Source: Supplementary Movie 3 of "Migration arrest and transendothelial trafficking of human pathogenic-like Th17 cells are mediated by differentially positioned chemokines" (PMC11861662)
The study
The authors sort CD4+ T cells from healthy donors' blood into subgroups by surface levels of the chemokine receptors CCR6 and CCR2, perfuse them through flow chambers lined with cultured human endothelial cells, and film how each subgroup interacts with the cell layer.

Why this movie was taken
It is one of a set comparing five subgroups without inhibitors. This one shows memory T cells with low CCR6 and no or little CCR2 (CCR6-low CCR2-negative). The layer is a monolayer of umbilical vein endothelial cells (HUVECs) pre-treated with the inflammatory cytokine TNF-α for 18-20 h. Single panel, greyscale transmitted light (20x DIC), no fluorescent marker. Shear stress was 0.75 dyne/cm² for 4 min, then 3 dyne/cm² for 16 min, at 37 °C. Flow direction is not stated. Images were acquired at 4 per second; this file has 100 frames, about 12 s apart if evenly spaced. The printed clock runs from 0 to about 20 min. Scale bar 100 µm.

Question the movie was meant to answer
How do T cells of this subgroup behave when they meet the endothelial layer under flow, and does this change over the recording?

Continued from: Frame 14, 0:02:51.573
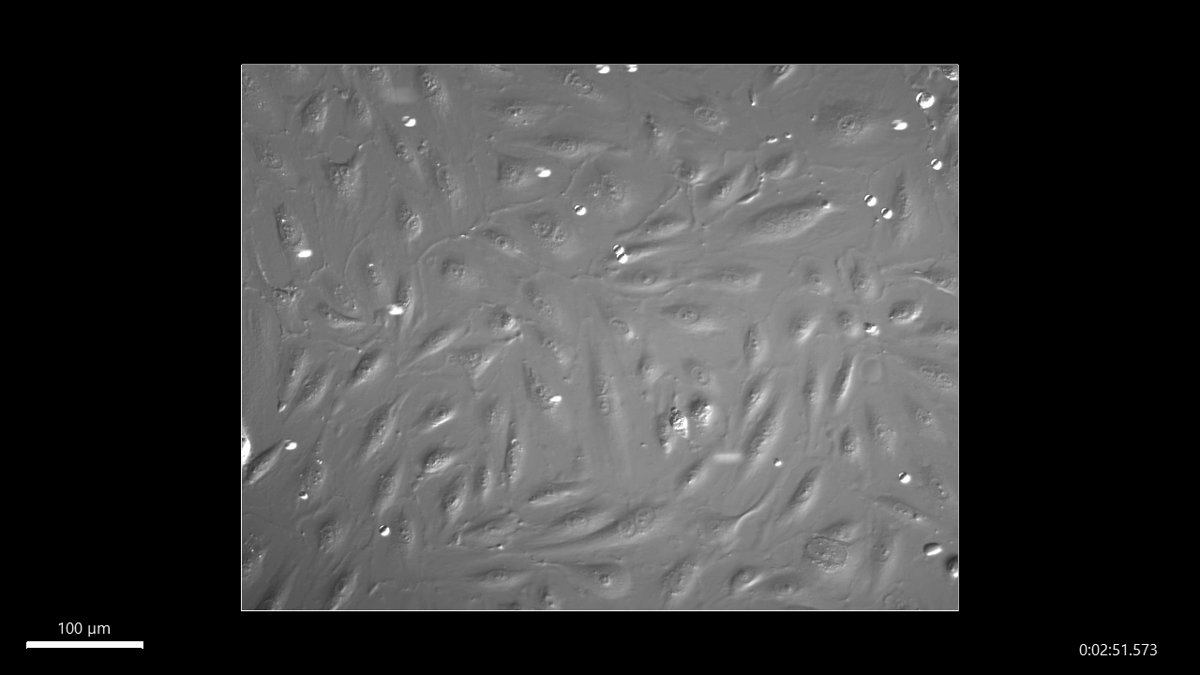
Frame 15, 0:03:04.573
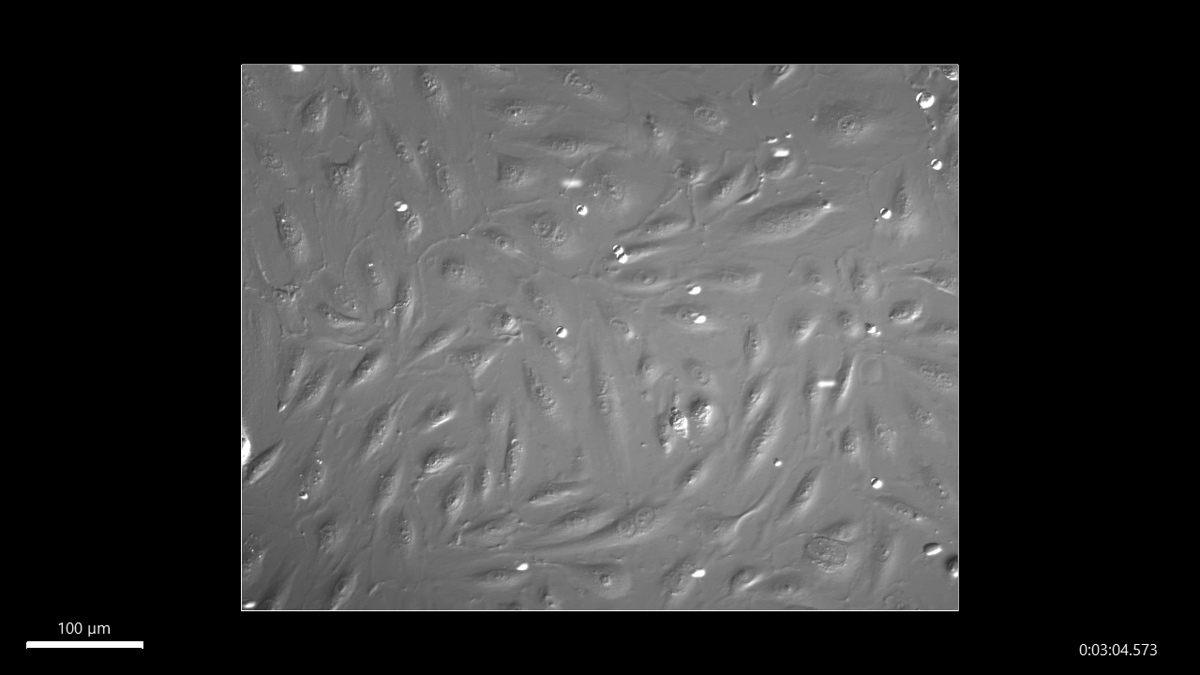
The inflamed endothelium still retains a small set of T cells, but even long-held, round ones can fail to stay. The round cell near the presumed upstream side, which had hardly moved for over a minute, has probably slid about 23 µm downstream (roughly 1.8 µm/s) unless another took its place, so its arrest was reversible. Both members of the touching pair at the elongated HUVEC's end remain fixed to within about 1 µm, now for a second interval, making stable integrin-mediated arrest likelier for the newcomer too. The T cell that had earlier slipped near the upstream side is also fixed, but the round cell about 18 µm downstream of it has gone, so that one was only slowed or weakly bound.

Near the pair, the single round T cell has shifted another 1–2 µm against the presumed flow, about 4 µm since 2:26. Repeated steps this way suggest early crawling. The irregular T cell among the converging HUVECs also advanced by about 1 µm and carries a small leading projection.

A sharp, round T cell and two brighter, smeared ones have newly appeared over HUVECs in the close-up; their retention is untested. No T cell is clearly entering the layer.

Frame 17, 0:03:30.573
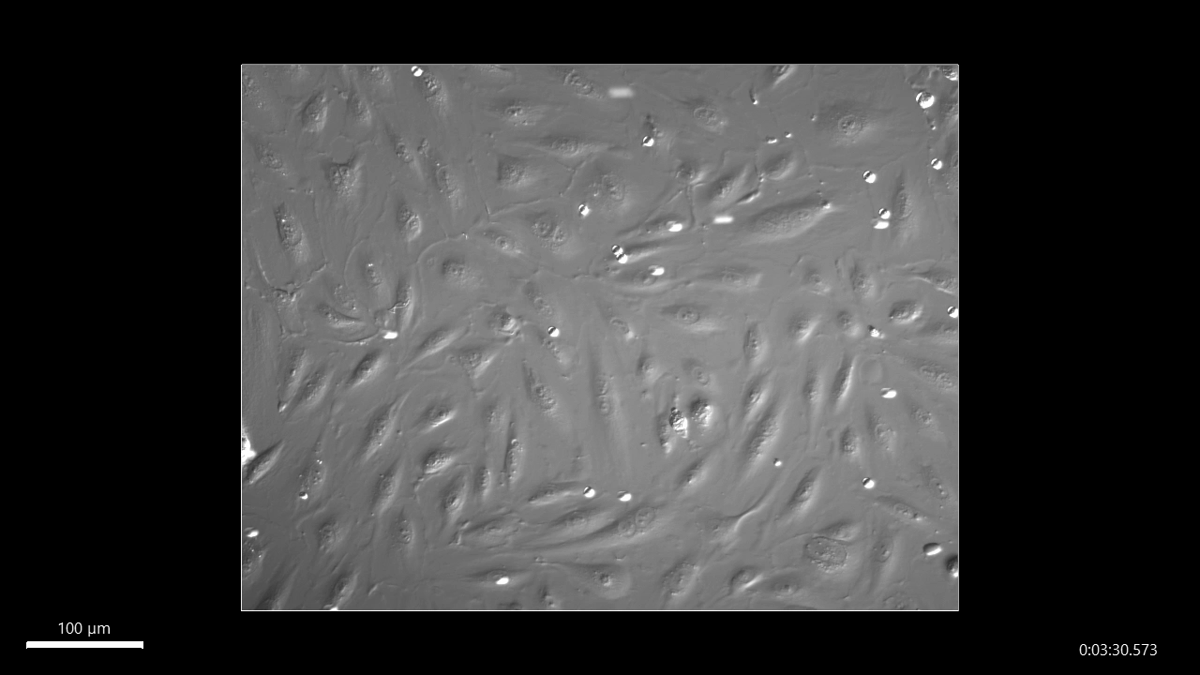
The inflamed endothelium now shows several grades of grip at low shear: arrest, slow slipping, brief contact and, in one or two cells, probable crawling. Both T cells of the touching pair remain fixed within about 1 µm over 26 s, so the newcomer's firm integrin-mediated arrest looks more secure. Two other round T cells, one downstream of the pair and one low on the presumed upstream side, have each crept about 7 µm downstream. At roughly 0.3 µm/s, this is probably bonds yielding and reforming under drag, since crawling should not so consistently follow the flow.

The T cell among the converging HUVECs, still irregular, has moved about 2 µm more against the flow and across it. The single T cell near the pair has shifted another 1–2 µm against the flow and looks slightly angular, so early crawling is a little likelier there too.

The two brighter, smeared newcomers left within 13 s. Several sharp, round T cells are new; one may have rolled about 65 µm from the upstream edge (5 µm/s), unless it is a separate arrival. None is clearly entering the layer.

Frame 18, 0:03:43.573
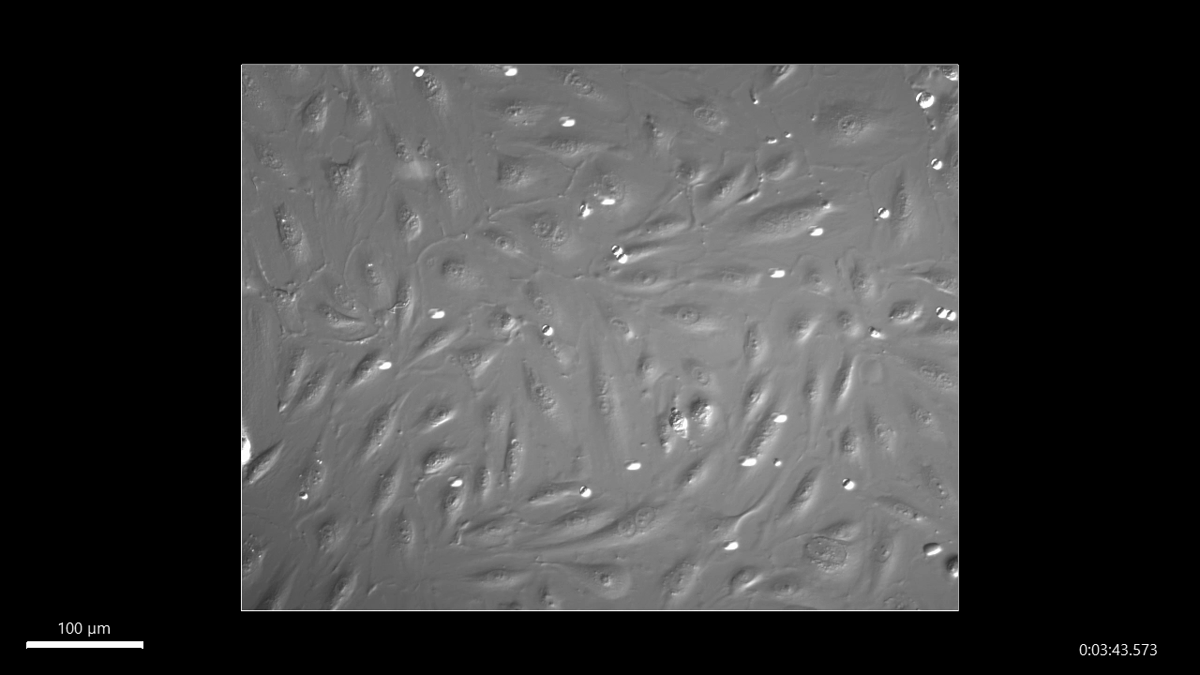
Grip on the inflamed endothelium is still changing from cell to cell at low shear: some bonds hold, while others let T cells roll. The low T cell on the presumed upstream side has probably advanced about 17 µm downstream, speeding up from roughly 0.3 to 1.3 µm/s. Its bonds are therefore breaking faster than they stabilise, unless another cell replaced it. Two other round T cells have crept about 3–5 µm the same way, consistent with slower slipping.

Both T cells of the touching pair remain fixed, as does a round one near the upstream side, whose smeared neighbour has gone. Two other round T cells have left their places.

The angular T cell near the pair has shifted only about 1 µm, but its outline is clearly less round. It is therefore the second T cell, after the irregular one among the converging HUVECs, to show probable integrin-supported spreading, although a brief shape change or an overlapping cell could look similar. The converging-HUVEC cell has moved about 1–2 µm further against the flow and across it. At the upstream edge, two T cells now lie close together; their retention is untested.

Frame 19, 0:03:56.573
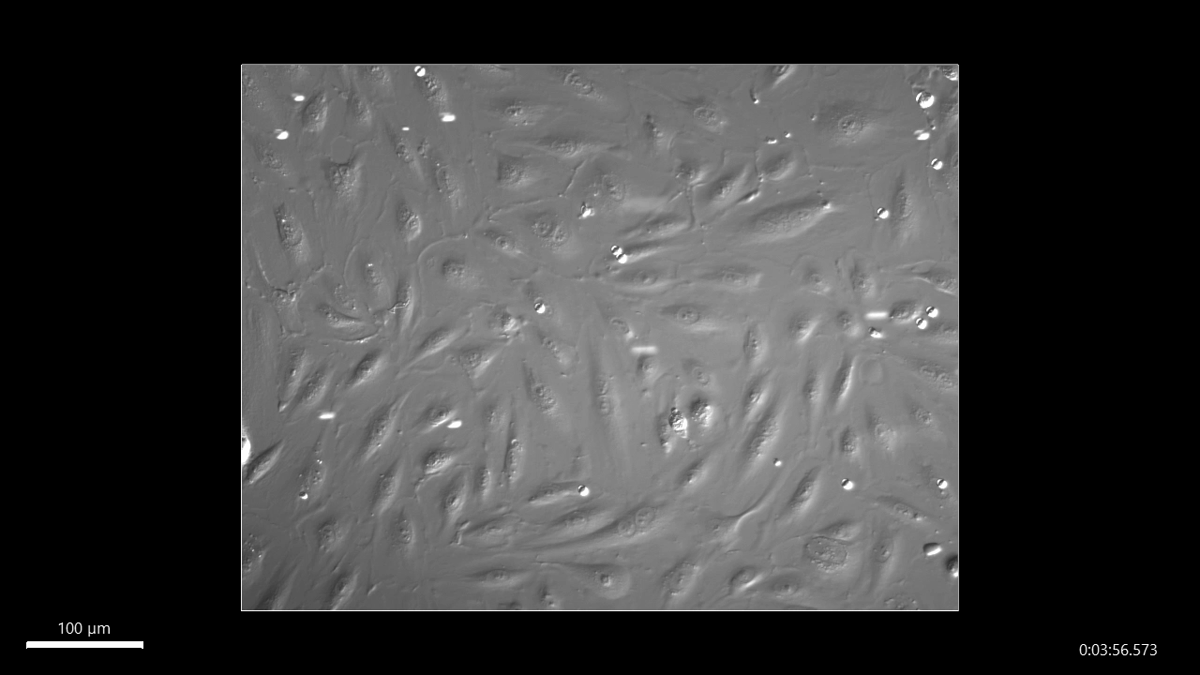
Low shear still seems to be acting, and the T cells are separating into those that keep their grip and those that do not. In the close-up, the bright, smeared T cells of 13 s ago have gone and two fainter streaks lie in their place. These are only about 25 µm long, like streaks seen in earlier minutes, and short smears persist elsewhere, so the step toward 3 dyne/cm² due at about 4 min has not visibly begun.

Both T cells of the touching pair, and several other round ones, have moved no more than about 1–2 µm. Among them is probably the low upstream cell that had sped up, so its bonds seem to have re-formed rather than failed. The angular T cell and the irregular one among the converging HUVECs remain in place, without clear further spreading.

A round T cell that had been creeping downstream of the pair is no longer on its track; one now lies about 20 µm away, mostly across the flow, so replacement is likelier than a slip. At the upstream edge, the two neighbouring T cells may have rolled about 15–20 µm (over 1 µm/s) and drawn slightly apart, unless they were replaced.

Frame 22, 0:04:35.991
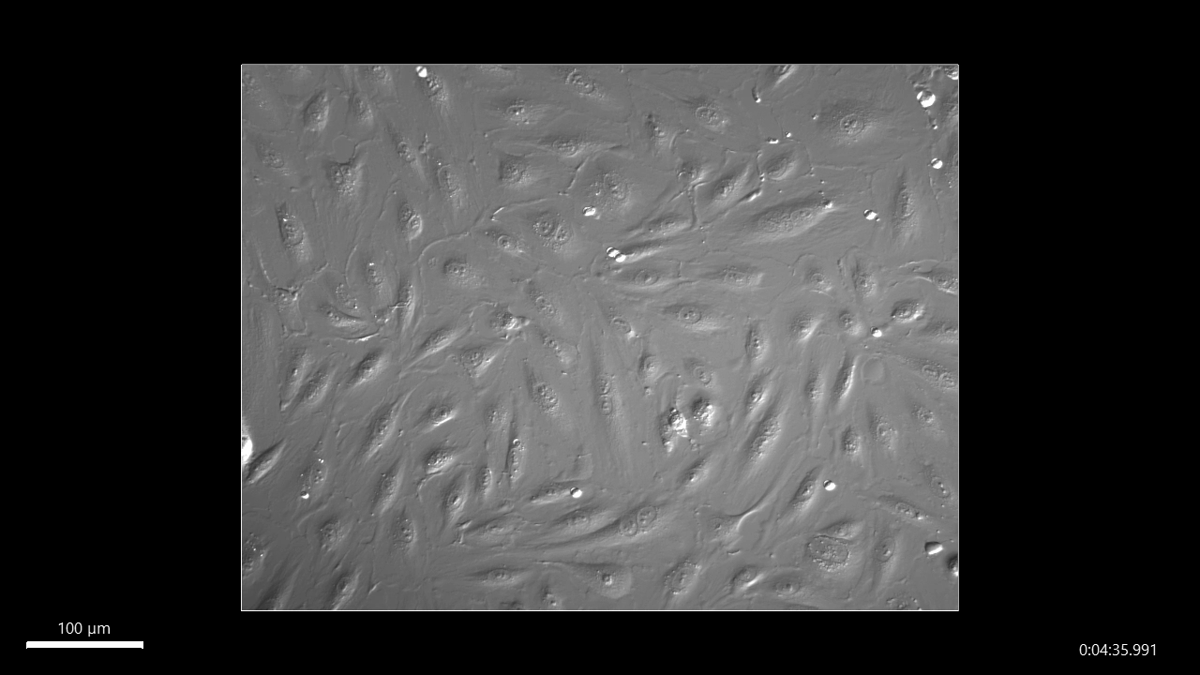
The rise in shear has now stripped the weakly bound T cells from the endothelium, leaving about nine that can resist or creep under the load. By 4:10 the short smears are gone. Passing cells leave faint streaks about 60–70 µm long, against at most about 25 µm at 3:57, in line with the fourfold step, so the full rise probably came just after 3:57. The two neighbouring T cells at the upstream edge and at least two others vanished in that interval, so their bonds could not carry the extra drag.

The touching pair, the angular cell and about three others have held within 2–3 µm, probably on numerous integrin bonds. One of them, the T cell among the converging HUVECs, has drawn into a more compact shape since 4:10, perhaps in response to the load. One low T cell lurched about 12 µm downstream, then crept only a few more, as if new bonds caught it. Two crept 6–11 µm, one looking irregular in outline. Another probably rolled about 28 µm before disappearing.

No new capture is evident, but far fewer T cells now pass, so capture is hardly being tested. No T cell has clearly entered the layer.

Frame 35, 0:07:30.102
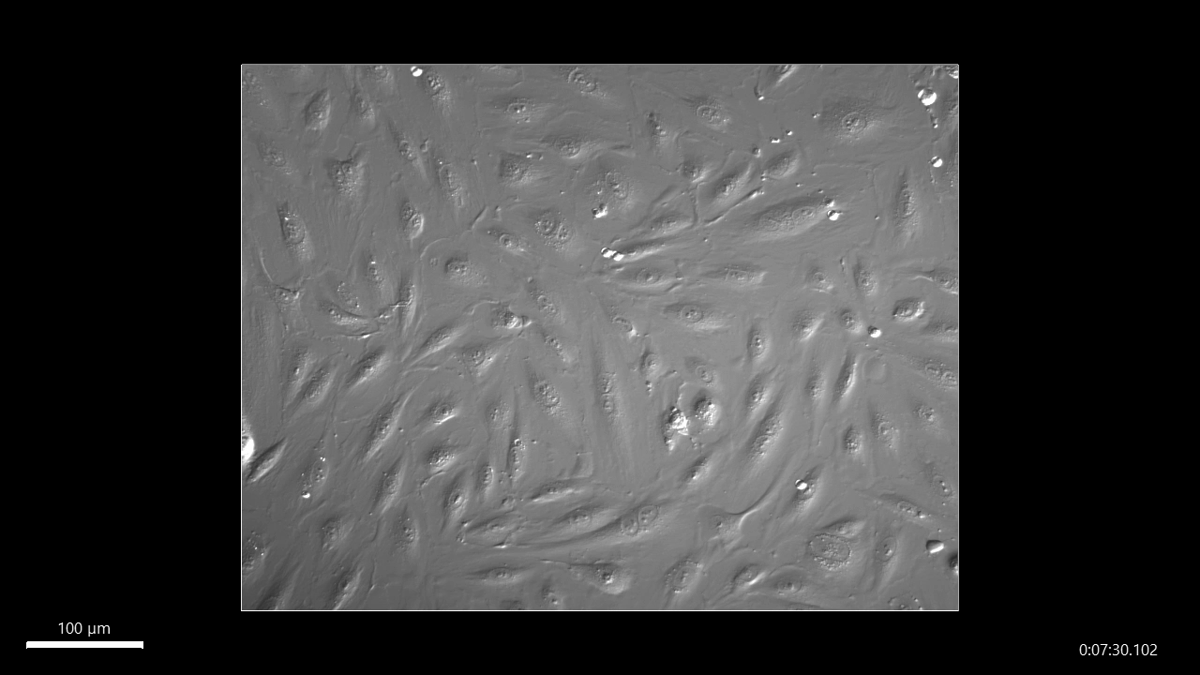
The remaining T cells now differ in how they resist high shear: one appears to be crawling, several are held or slipping, and one has lost its grip. The angular T cell has moved about 8 µm against the presumed flow in nearly 3 min and looks flatter, less refractile and irregular. Drag cannot explain that direction, so active crawling with some spreading is now the best reading. In other work, CD4+ T cells crawl upstream on TNF-treated HUVECs through LFA-1 on ICAM-1 (PMC6527389), which may apply here. The T cell among the converging HUVECs has kept its place but became lower and elongated again from about 5:54.

A round T cell near the large elongated HUVEC slid about 19 µm in 26 s, then slowed steadily to near arrest, as if bonds accumulated. Another did the opposite: it crept, accelerated to about 1 µm/s and disappeared, probably detaching. A third slipped 24 µm onto a HUVEC cell body. The touching pair holds, though one member has shifted about 4 µm.

About eight T cells remain. No capture is seen, but almost no cells pass by. None has clearly entered the layer.

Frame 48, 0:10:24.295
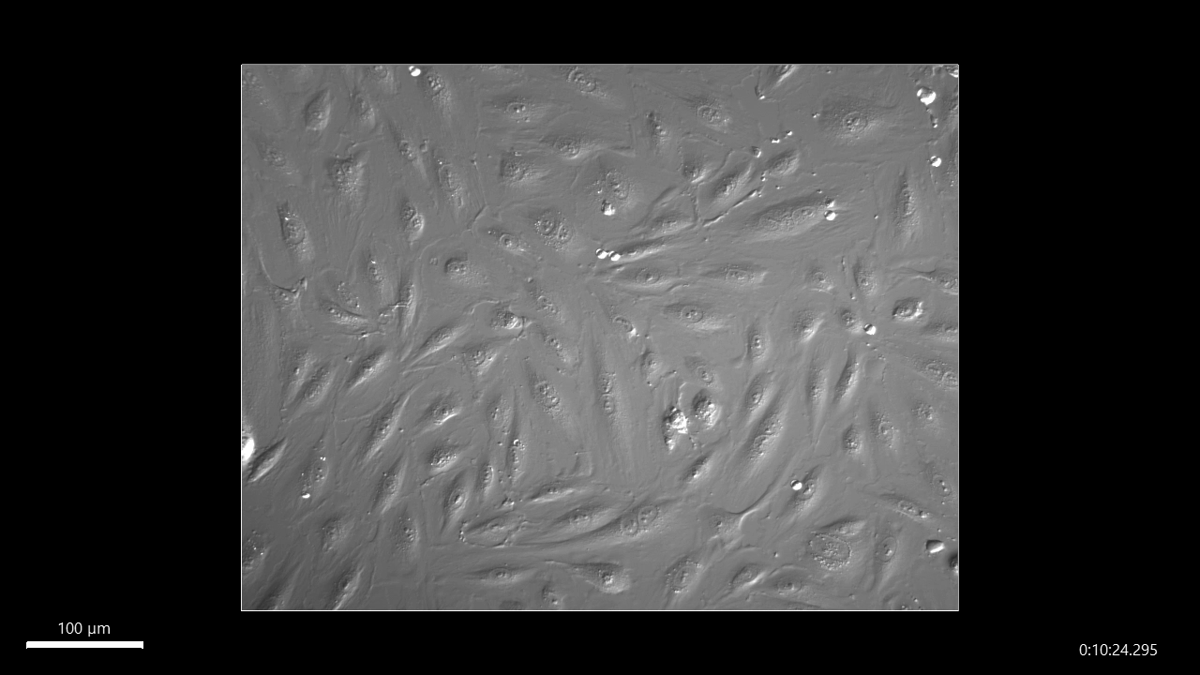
The T cell population has settled: all eight or so T cells from 7:30 are still on the endothelium after nearly 3 min at high shear, so the weakly bound ones have probably already been shed. No new capture is evident, and almost no T cells pass that could be caught.

The angular T cell has advanced another 6–8 µm against the presumed flow, at about 2–3 µm/min, while its neighbours drift the other way or stay put. This strengthens the case for slow active crawling. Its body is compact and bright again, with a small irregular projection, so the earlier flattening was probably a passing shape change rather than lasting spreading. The T cell among the converging HUVECs has likewise become compact and round, by about 8:37, so reshaping can reverse while the cell stays bound.

The touching pair is loosening: the downstream member has slipped about 4 µm, while the upstream one has moved 2–3 µm. The downstream cell evidently holds through its own contacts with the HUVEC. Two other T cells have also slipped about 4 µm downstream, only about 0.02 µm/s, consistent with many integrin bonds yielding slowly. No T cell has clearly entered the layer, so durable adhesion is not leading to visible transmigration so far.

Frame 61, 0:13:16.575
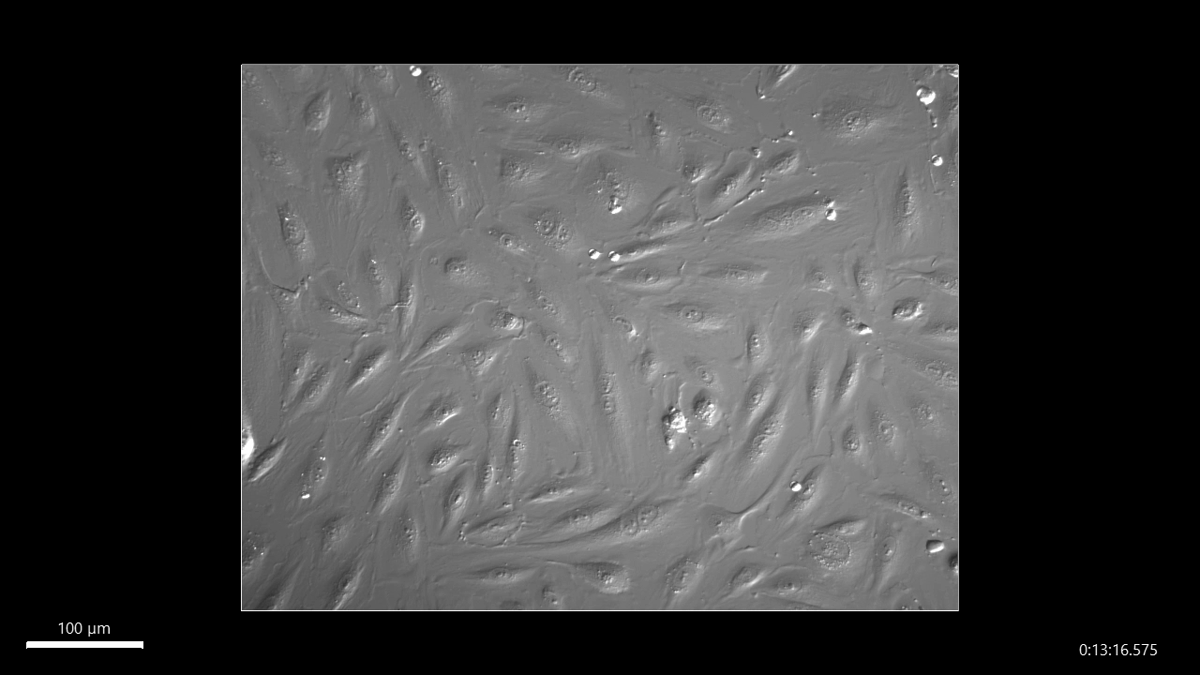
Reshaping is resuming among the held T cells at high shear. The T cell among the converging HUVECs on the presumed upstream side, compact and round since about 8:37, stayed so until about 11:19, was angular by 12:00, and is now a low, elongated wedge that has shifted about 5 µm downstream. A change kept for over a minute suggests that chemokine or integrin signals are again remodelling its actin to polarise and spread it, as they probably did earlier when it crawled at low shear. It is less refractile, but still visible on the layer, so entry is not established. The round T cell beside the tip of the large elongated HUVEC has also become slightly angular since about 13:03, without moving.

The angular T cell has advanced another 6–7 µm, mostly against the presumed flow, at roughly 2 µm/min, which again supports active crawling. The touching pair has separated: the downstream member slipped about 7 µm, mostly before 12:00, while the upstream one barely moved, so each holds on its own. The other adherent T cells scarcely moved. None has been lost, so adhesion remains durable in this small minority; with no T cells seen passing, capture is no longer being tested.

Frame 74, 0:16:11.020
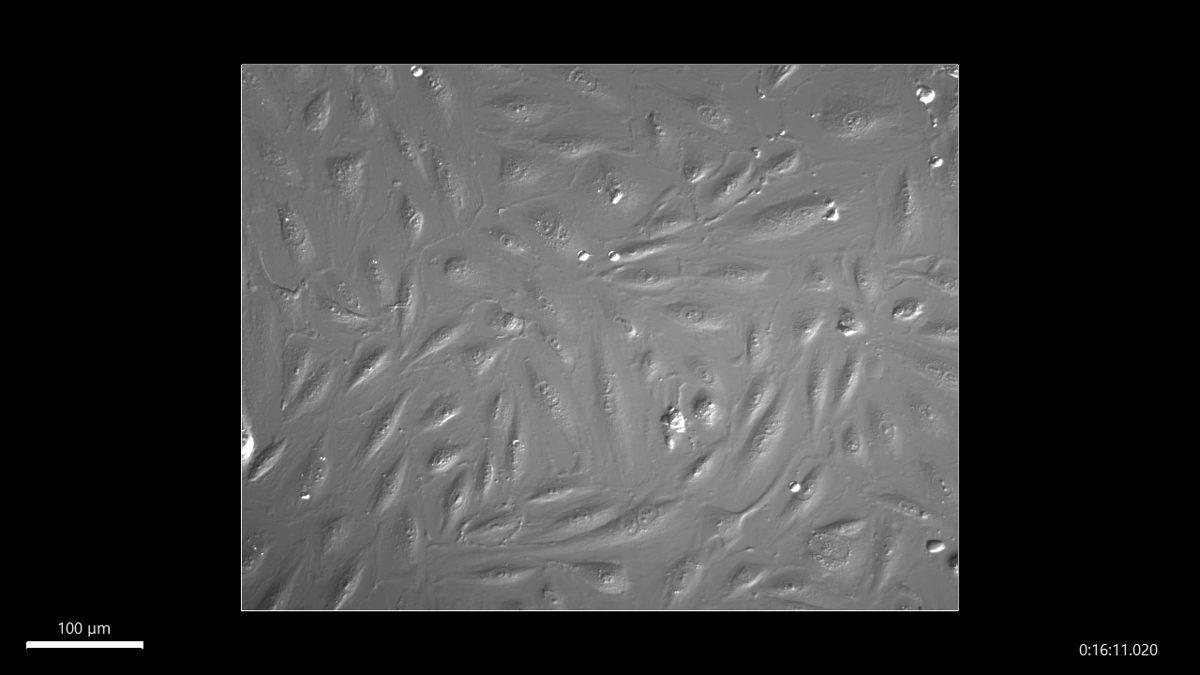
The adherent T cells stay bound at high shear, but more of them are now reshaping or moving on the endothelium. The wedge-shaped T cell among the converging HUVECs has travelled steadily, about 15 µm, mostly downstream, onto the thick part of a HUVEC. At roughly 5 µm/min with a continually changing, irregular outline, polarised crawling is likely, though drag could supply some of the motion. It now looks darker and blends with that HUVEC. It may be flattening or starting to enter, but overlap with the nucleus beneath makes this undecidable.

The T cell beside the tip of the large elongated HUVEC has put out small lobes and lost its round outline by about 15:44 while staying in place, so it is probably spreading. The one near the upstream edge broadened briefly at about 15:30. The angular T cell has moved about 8 µm, now mainly across the flow, lengthening and then shortening as it went, which fits active crawling that is not strictly upstream.

The downstream former pair member slipped another 9–10 µm, almost half between 14:36 and 15:17, as if bonds gave way in a step and then re-formed. A thin process often trails from its upstream side, probably a membrane tether or tail stretched by drag. Its upstream partner stayed, and no followed T cell has been lost.

